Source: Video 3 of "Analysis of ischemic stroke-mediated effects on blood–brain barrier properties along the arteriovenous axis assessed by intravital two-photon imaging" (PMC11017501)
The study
The authors block a cortical branch of the middle cerebral artery in living, anaesthetised adult mice by photothrombosis (rose bengal plus green laser) through a cranial window, and follow the vessels by two-photon microscopy to study barrier properties and blood flow in different vessel types.

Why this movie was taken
It films a capillary bed in a Claudin5-GFP mouse during the acute phase after occlusion. Green is cytosolic GFP in endothelial cells; red is TRITC70, a 70 kDa fluorescent dextran put into the bloodstream; very bright GFP can bleed into the red channel. The large left panel is the merged view (scale bar 50 µm). Arrowheads mark capillaries chosen by the authors; the one at the magenta arrowhead is magnified at right (scale bars 10 µm), apparently as merge, green and red from top to bottom. The printed clock gives minutes after occlusion, from 33 to about 130 min; the frame interval is not stated, nor whether frames are single planes or projections.

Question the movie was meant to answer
Does the blood tracer stay inside the capillaries after the occlusion or not, and if its distribution changes, where and when?

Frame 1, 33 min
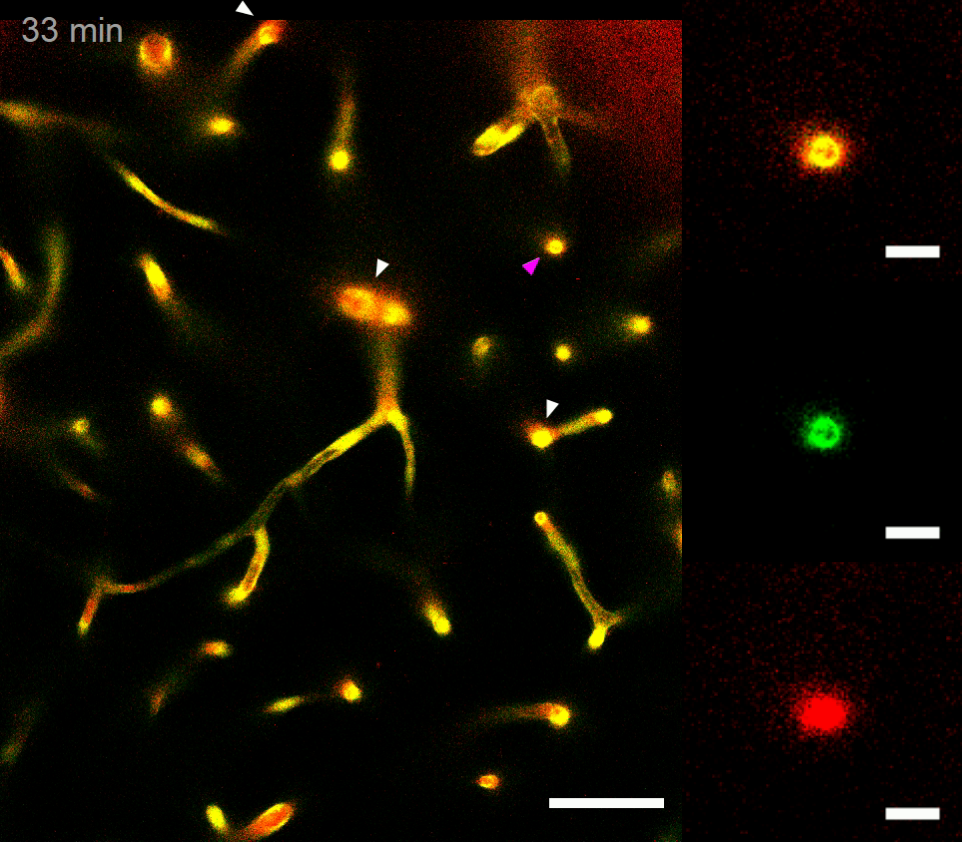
This is a cortical capillary bed whose endothelial cells, filled with cytosolic GFP, form the blood–brain barrier. Normally, claudin-5-containing tight junctions seal the clefts between these cells and vesicle traffic across them is kept low, with support from pericytes and astrocyte endfeet, so a 70 kDa dextran should stay in the plasma. Occlusion deprives the endothelium of flow and oxygen, and the experiment asks whether, where and when the dextran then escapes. Because the GFP is cytosolic, it reports the endothelial cell body and not the junctions themselves.

At 33 min most of the barrier appears to hold: tracer overlaps or lies within the GFP-outlined walls, and most of the tissue between capillaries is dark. The magenta-marked capillary, cut in cross-section, keeps a GFP ring about 7 µm across around a tracer-filled lumen. Tracer already reaches beyond this ring and is roughly twice as strong on one side as on the opposite side, which could be early leak, blur or plasma in a slanting segment. Stronger tracer haloes surround the paired profiles at the central arrowhead and one side of the capillary to their lower right, so local leakage may already have begun there. The broad haze in one corner could be extravasated dextran or out-of-focus light from a larger vessel. Retained tracer shows that plasma fills these capillaries, but not that blood is flowing.

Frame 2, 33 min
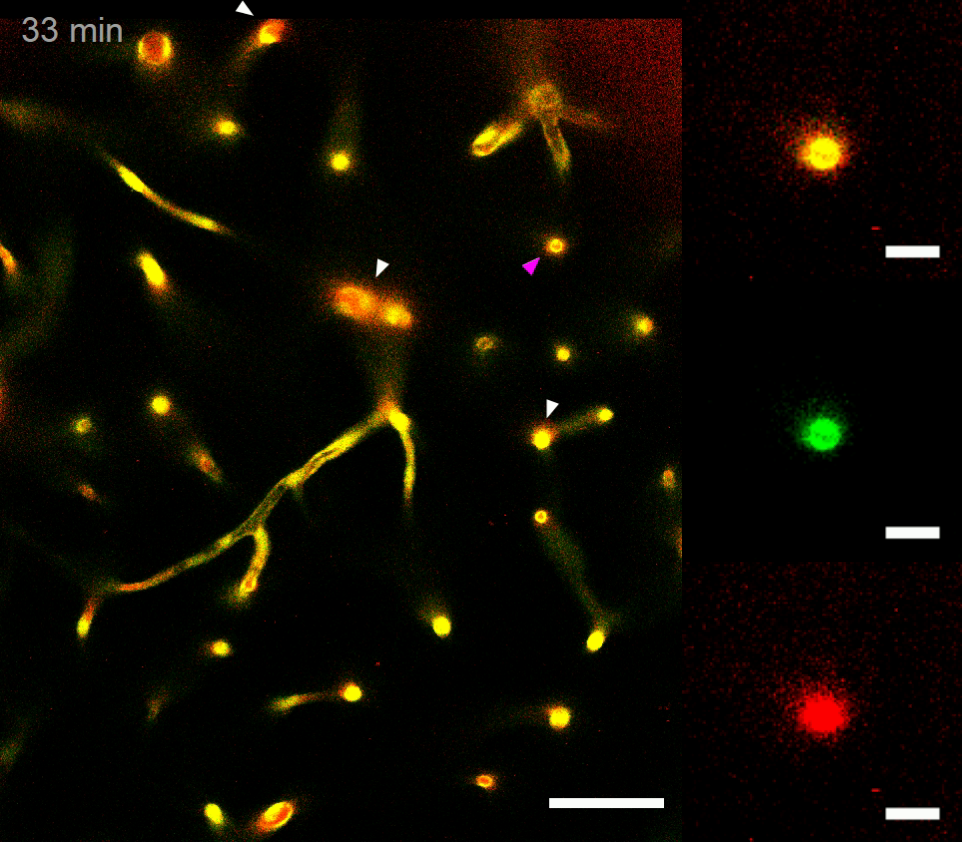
The barrier shows no clear change within this minute of the clock. Several capillary segments fade, including the one below the lower-right arrowhead, but their GFP and tracer dim together while neighbouring segments and cross-sections sharpen. That fits a small shift in the depth of tissue sampled. If a capillary were losing plasma, its tracer should drop while the endothelial GFP stayed, and tracer escaping through the wall should build up outside it.

The central pair keeps its tracer halo through this shift, whereas the halo at the lower-right arrowhead weakens by about a quarter. Neither grows. They could be dextran already held in the tissue next to the wall, though blur from vessel just above or below remains possible, and the quick loss at the lower-right capillary suits blur or a slanting segment. The corner haze weakens as the depth changes, which favours light from a larger out-of-focus vessel over accumulating leak. At the magenta-marked capillary, the endothelium still surrounds tracer, and the surrounding signal is not larger, so there is no sign yet that this wall has opened further.

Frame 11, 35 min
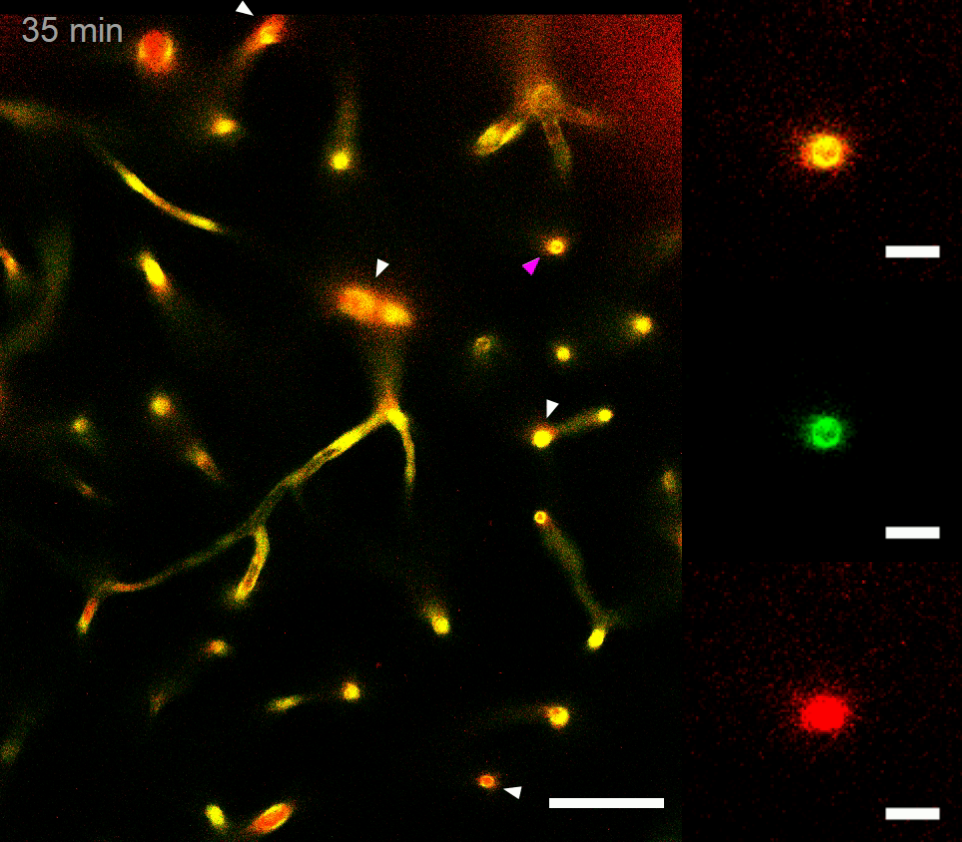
The capillary barrier still shows no clear new opening by 35 min. At the magenta-marked capillary, the endothelial ring sharpens around its lumen while the GFP dims and the nearby tracer stays a narrow rim, so a slight depth change explains this better than wall rupture. The haloes at the central pair and the lower-right arrowhead also fail to expand steadily, as sustained leakage should make them do. The newly marked lower capillary holds tracer within its profile, with no convincing spread into the tissue.

The larger vessel near the top arrowhead now looks filled with tracer, with a less distinct GFP wall. Plasma may have replaced blood cells there, since cells exclude dextran, but a different sampled depth could look the same. The corner haze strengthens and reaches further, carrying tracer without matching GFP. This weakens my earlier preference for out-of-focus vessel light: dextran accumulating in tissue is again plausible, though neither source is proven.

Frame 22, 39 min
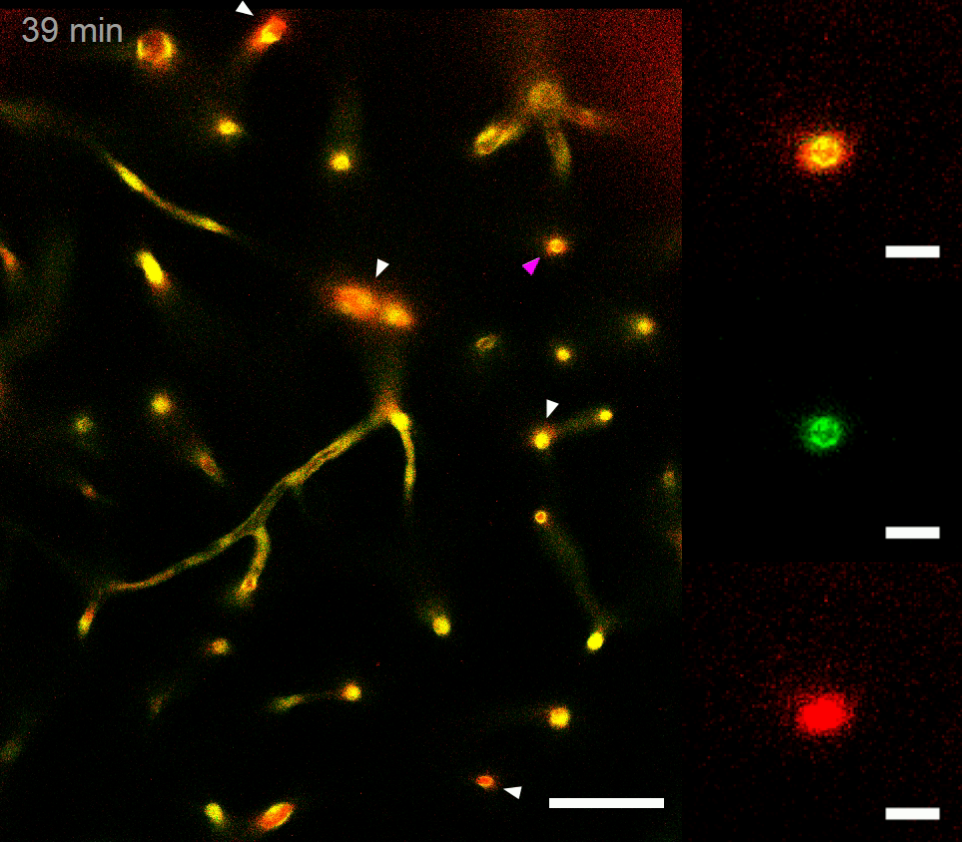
The barrier shows no convincing new seepage by 39 min. At the magenta-marked capillary, tracer looks slightly more prominent, but mainly because the endothelial GFP dims by about a tenth. The tracer itself still spans about 13 µm, as at 35 min, and keeps the same heavier side. A growing leak should widen this fringe, so dextran already lying beside the wall, blur, or plasma in a slanting segment explain it better than fresh escape.

The central pair's outer profile also keeps a broad halo, but that halo weakens slightly along with its GFP. The halo at the lower-right arrowhead fades by roughly a sixth. If these haloes are leaked dextran, they are being lost or moving out of the sampled depth faster than new dextran arrives. No plume spreads into the tissue anywhere.

The larger vessel near the top arrowhead regains its GFP-outlined wall around a darker lumen by 36 min and keeps it, so its uniform filling at 35 min lasted only a minute or two. The corner haze also weakens slightly, so its earlier strengthening was not sustained accumulation of dextran.

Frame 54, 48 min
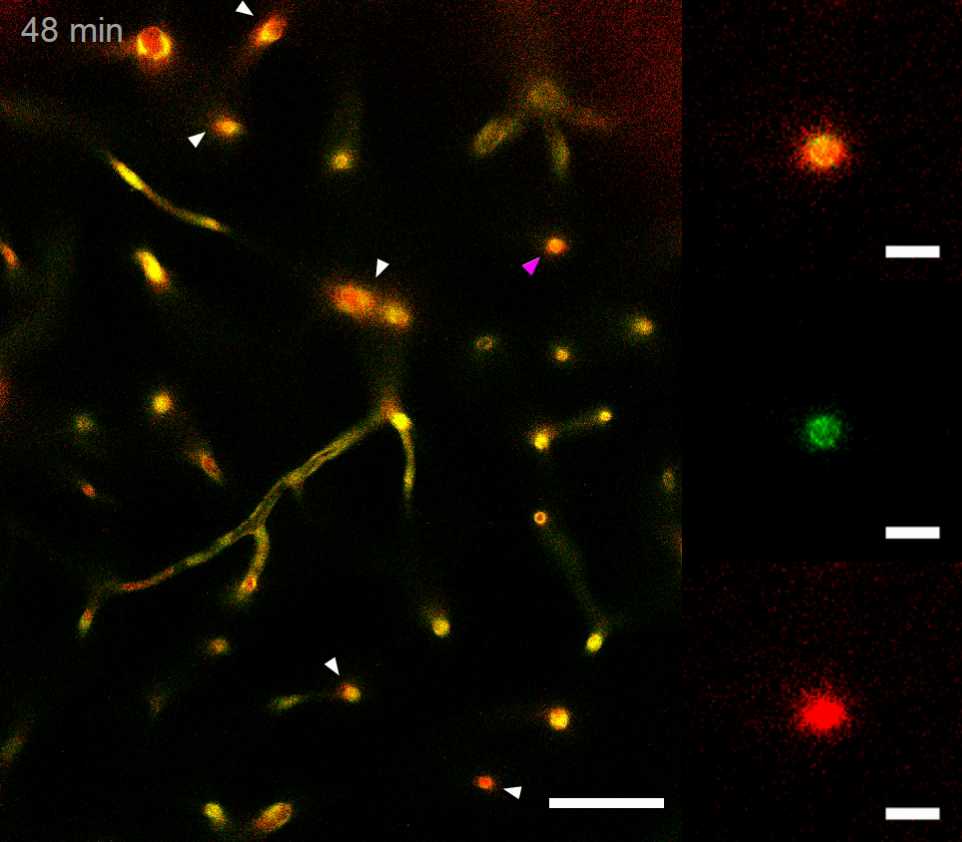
Leakage, if it is occurring, stays patchy, and most of the change in this interval comes as one step. At about 41 min endothelial GFP drops across much of the bed from one frame to the next, by roughly a third in several capillaries. A simultaneous change in scattered cells fits a shift in sampled depth better than bleaching or cell rupture.

Two newly marked capillaries, one near the large vessel at the top and one in the lower field, become richer in tracer relative to GFP around that step. In the lower one, tracer sits mainly on one side, as expected if dextran crosses at one weak spot; this movie cannot tell a loosened junction from vesicle transport. In other photothrombosis work, capillary leak of a 70 kDa dextran is focal and favours places where pericyte bodies sit (PMC7830159), but no pericyte label is present here. Both haloes weaken again by 48 min, so a brief view of plasma in a slanting segment explains them equally well.

The magenta-marked capillary's tracer profile narrows in the same step, from about 13 to 12 µm, and stays narrower. The central pair's halo loses about a fifth of its strength, and the lower-right capillary's about a third. Nothing here shows a leak that grows.

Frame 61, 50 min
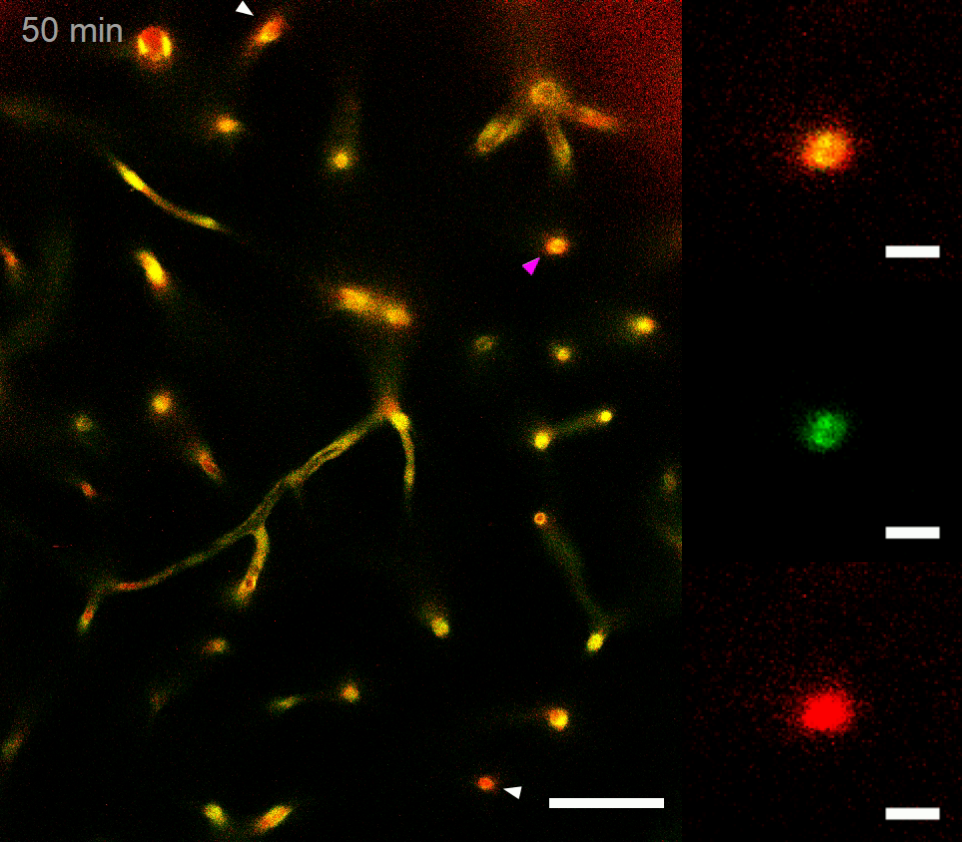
The barrier shows no new opening by 50 min. Its appearance changes in one quick step at 49 min, in scattered vessels at once, which fits a shift in sampled depth better than simultaneous failure or repair of many endothelial walls. The branching vessel near the corner sharpens and one branch fills out with tracer, while the corner haze brightens in the same step. That again favours light from a large nearby vessel over dextran building up in tissue.

The magenta-marked capillary regains GFP in that step, so bleaching cannot be the whole cause of its earlier dimming. Its tracer fringe strengthens and widens with the GFP, back to about its extent before 41 min. A fringe that comes and goes with the wall is set at least partly by depth, so slow leak, blur and a slanting segment all remain possible. The central pair loses about a quarter of its halo within a few frames, and the lower capillary's one-sided tracer becomes less distinct. Clearance of leaked dextran would probably be more gradual, so those signs of leak now look weaker. The lower-right capillary has lost most of its starting halo and now holds its tracer within a GFP-rich profile.

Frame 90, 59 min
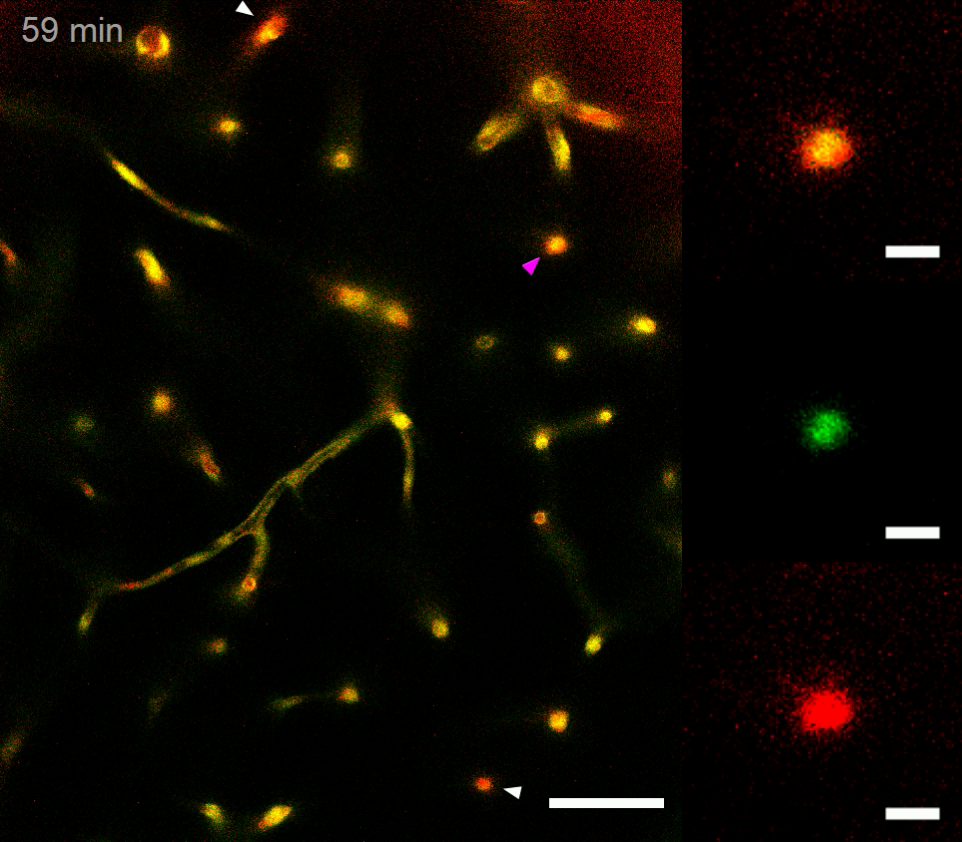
The capillary bed again shows no clearly growing leak. At the top arrowhead, tracer strengthens by about 55-56 min and extends past the GFP-marked endothelium as a diffuse tail, but this only partly restores the stronger signal it had at 33-39 min. Dextran may lie in the tissue beside this wall. The tail follows the vessel's own direction, though, so plasma in a segment leaving the sampled depth explains its rise and fall at least as well.

The magenta-marked endothelium remains intact as a cell layer. Its tracer rim becomes slightly more ragged and stays heavier on the side favoured since 33 min, without forming a plume, so any seepage there is still very slow. The lower arrowhead capillary holds tracer tightly, which argues against growing leak. The branching vessel brightens and dims in different segments, in GFP as well as tracer, so depth changes continue. The large vessel near the top again shows a darker lumen inside its GFP wall, probably because blood cells displace plasma; its barrier need not have changed.

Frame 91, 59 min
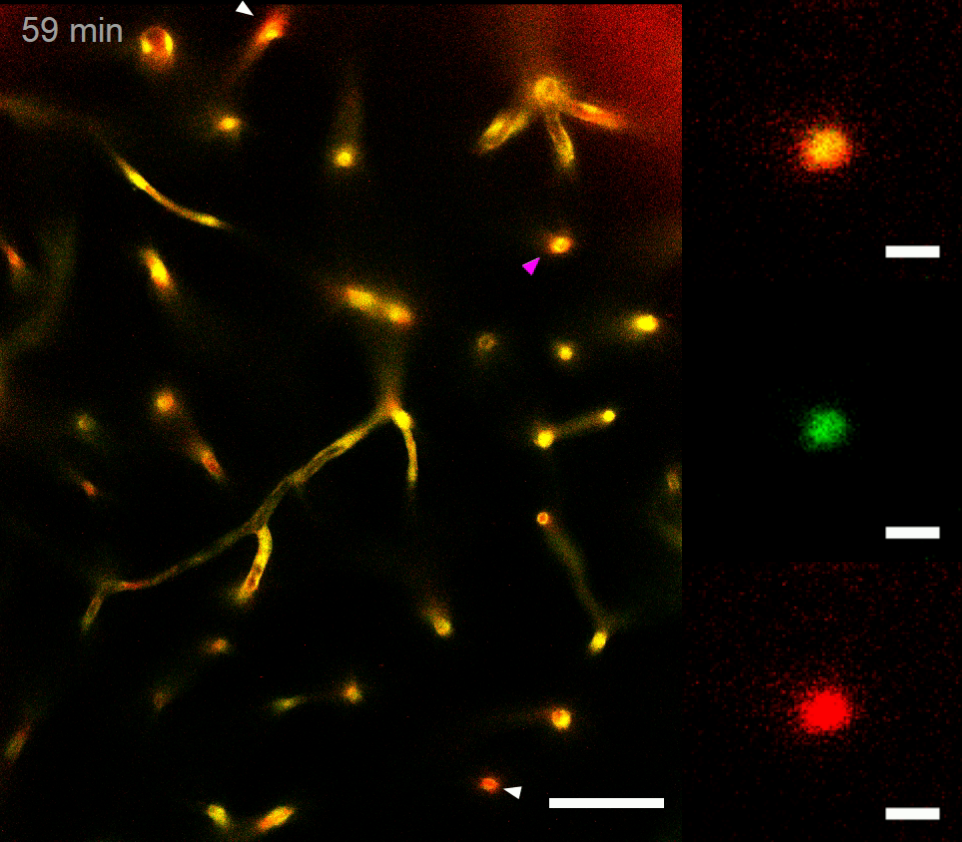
The capillary barrier shows no new opening in this interval, which falls within the same clock minute. GFP and tracer brighten together across the bed, and faint connecting segments emerge, including a longer stretch of the branching vessel's side branch and the link between two lower-right profiles. Dextran escaping through walls would not raise endothelial GFP, so a shift in sampled depth, probably with a change in signal collection because the image grain also falls at once, explains this better.

At the top arrowhead, the tracer tail becomes a more defined, tapering strip that continues the capillary's line. This favours plasma inside an obliquely running segment over leakage. The magenta-marked endothelium regains GFP in its core while tracer still extends past it, heavier on the same side. Its fringe brightens, as do the surrounds of many other capillaries, including the lower arrowhead capillary, whose faint surround nearly doubles. Because all this happens in one step and in many vessels, it cannot be counted as escape through individual walls. The corner haze strengthens along with everything else, so it cannot be counted as new extravasation.

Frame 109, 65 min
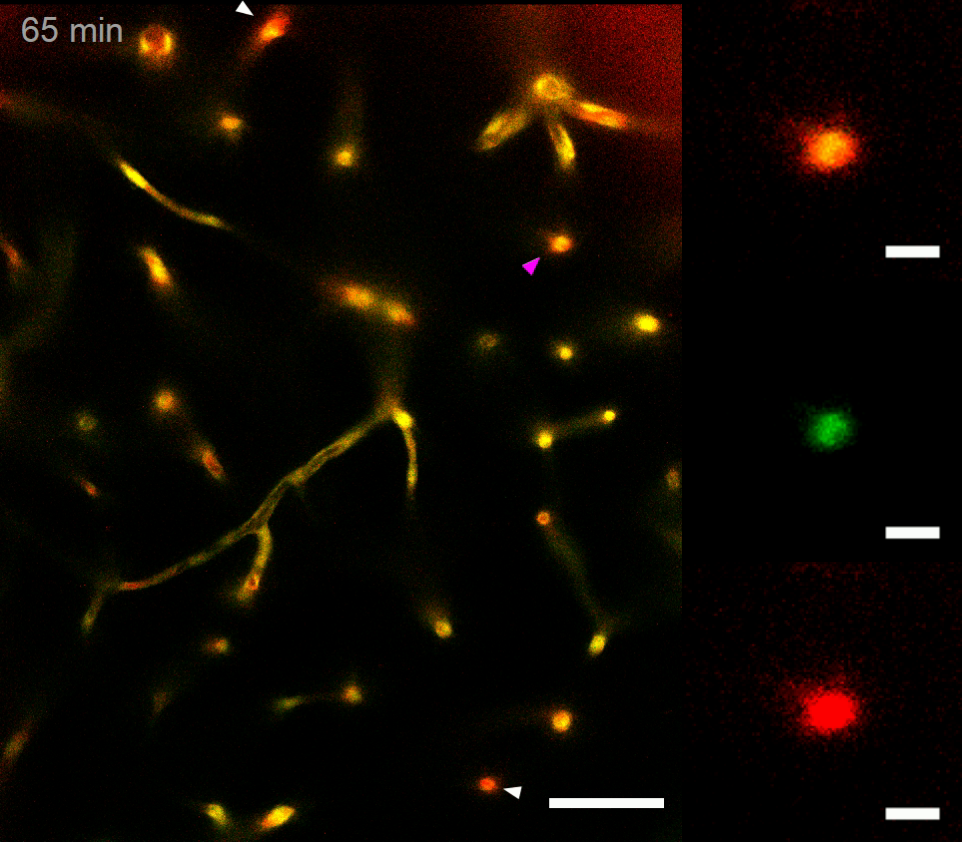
The barrier shows no clear new leak between 59 and 65 min. At the magenta-marked capillary, tracer still spreads past the endothelium as a faint, lopsided fringe while the GFP profile stays compact and round. The heavier side is the one favoured since 33 min, so this is not the start of leakage. The fringe covers slightly more ground by 65 min, but it is no brighter than in the first minute of this stretch and sends no plume into the tissue. Dextran may be lodged beside this wall; an oblique segment just outside the sampled depth would look the same.

The central pair's outer end gains tracer relative to GFP, mainly because GFP falls, so it is at most weak evidence for leak. At the top arrowhead the tracer tail shortens while the capillary stays tracer-rich, which supports plasma in an oblique segment rather than dextran accumulating in tissue. The lower arrowhead capillary still holds its tracer without a growing halo, and the corner haze dims. Most of the bed therefore remains sealed.

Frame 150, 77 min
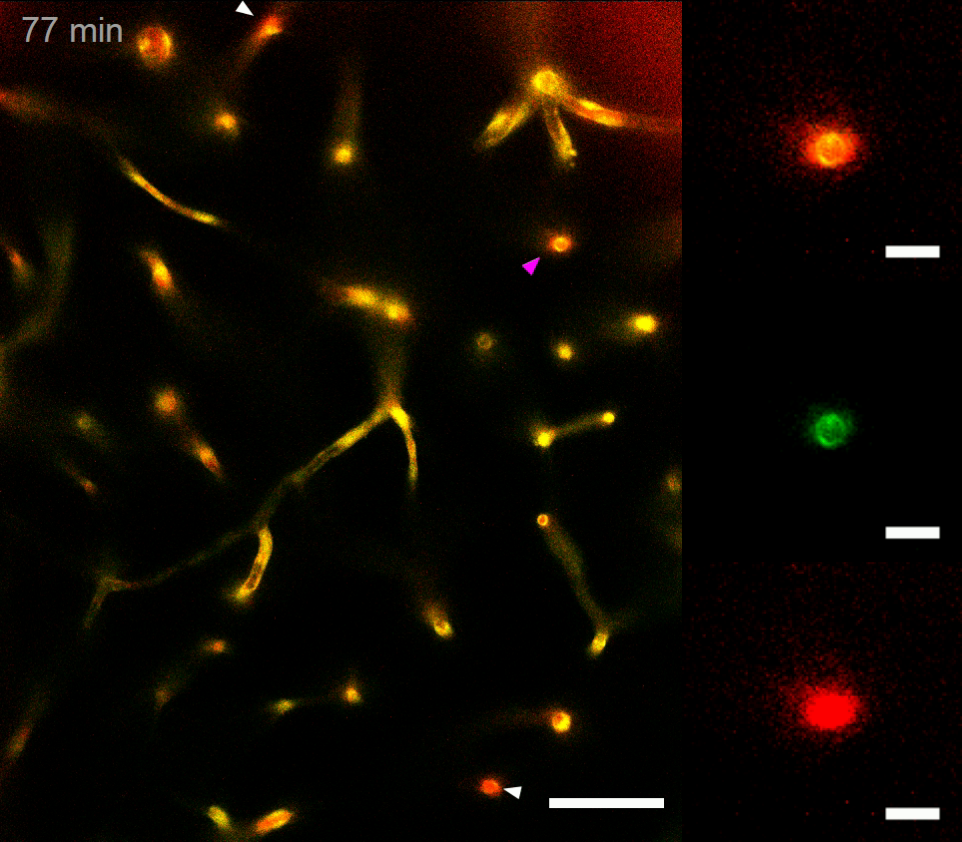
The case for dextran beside the magenta-marked capillary strengthens a little. By 77 min its endothelium is again a crisp GFP ring around a lumen, yet tracer forms a slightly broader fringe outside it, with the same heavier side. A sharply resolved wall makes blur a weaker explanation. The endothelium stays in place, which fits increased vesicle transport or loosened junctions better than rupture, though this movie cannot separate the first two. The fringe widens by only about half a micrometre in 12 min and forms no plume.

The endothelium itself changes shape elsewhere. On the middle branch of the branching vessel near the corner, a rounded, GFP-filled bulge grows out from the wall, about 3 µm across by 74 min, and a smaller body appears below it. These could be endothelial blebs, a common response of stressed cells, or parts of the wall brought into view by tissue movement.

The lower arrowhead capillary gains a slightly wider tracer rim, a possible second leak site but less convincing. The long branching vessel's main stretch fades after about 73 min, losing GFP and tracer together while its side branch sharpens. That is a depth change, so it shows neither plasma loss nor endothelial death. Most other capillaries retain tracer without new haloes.

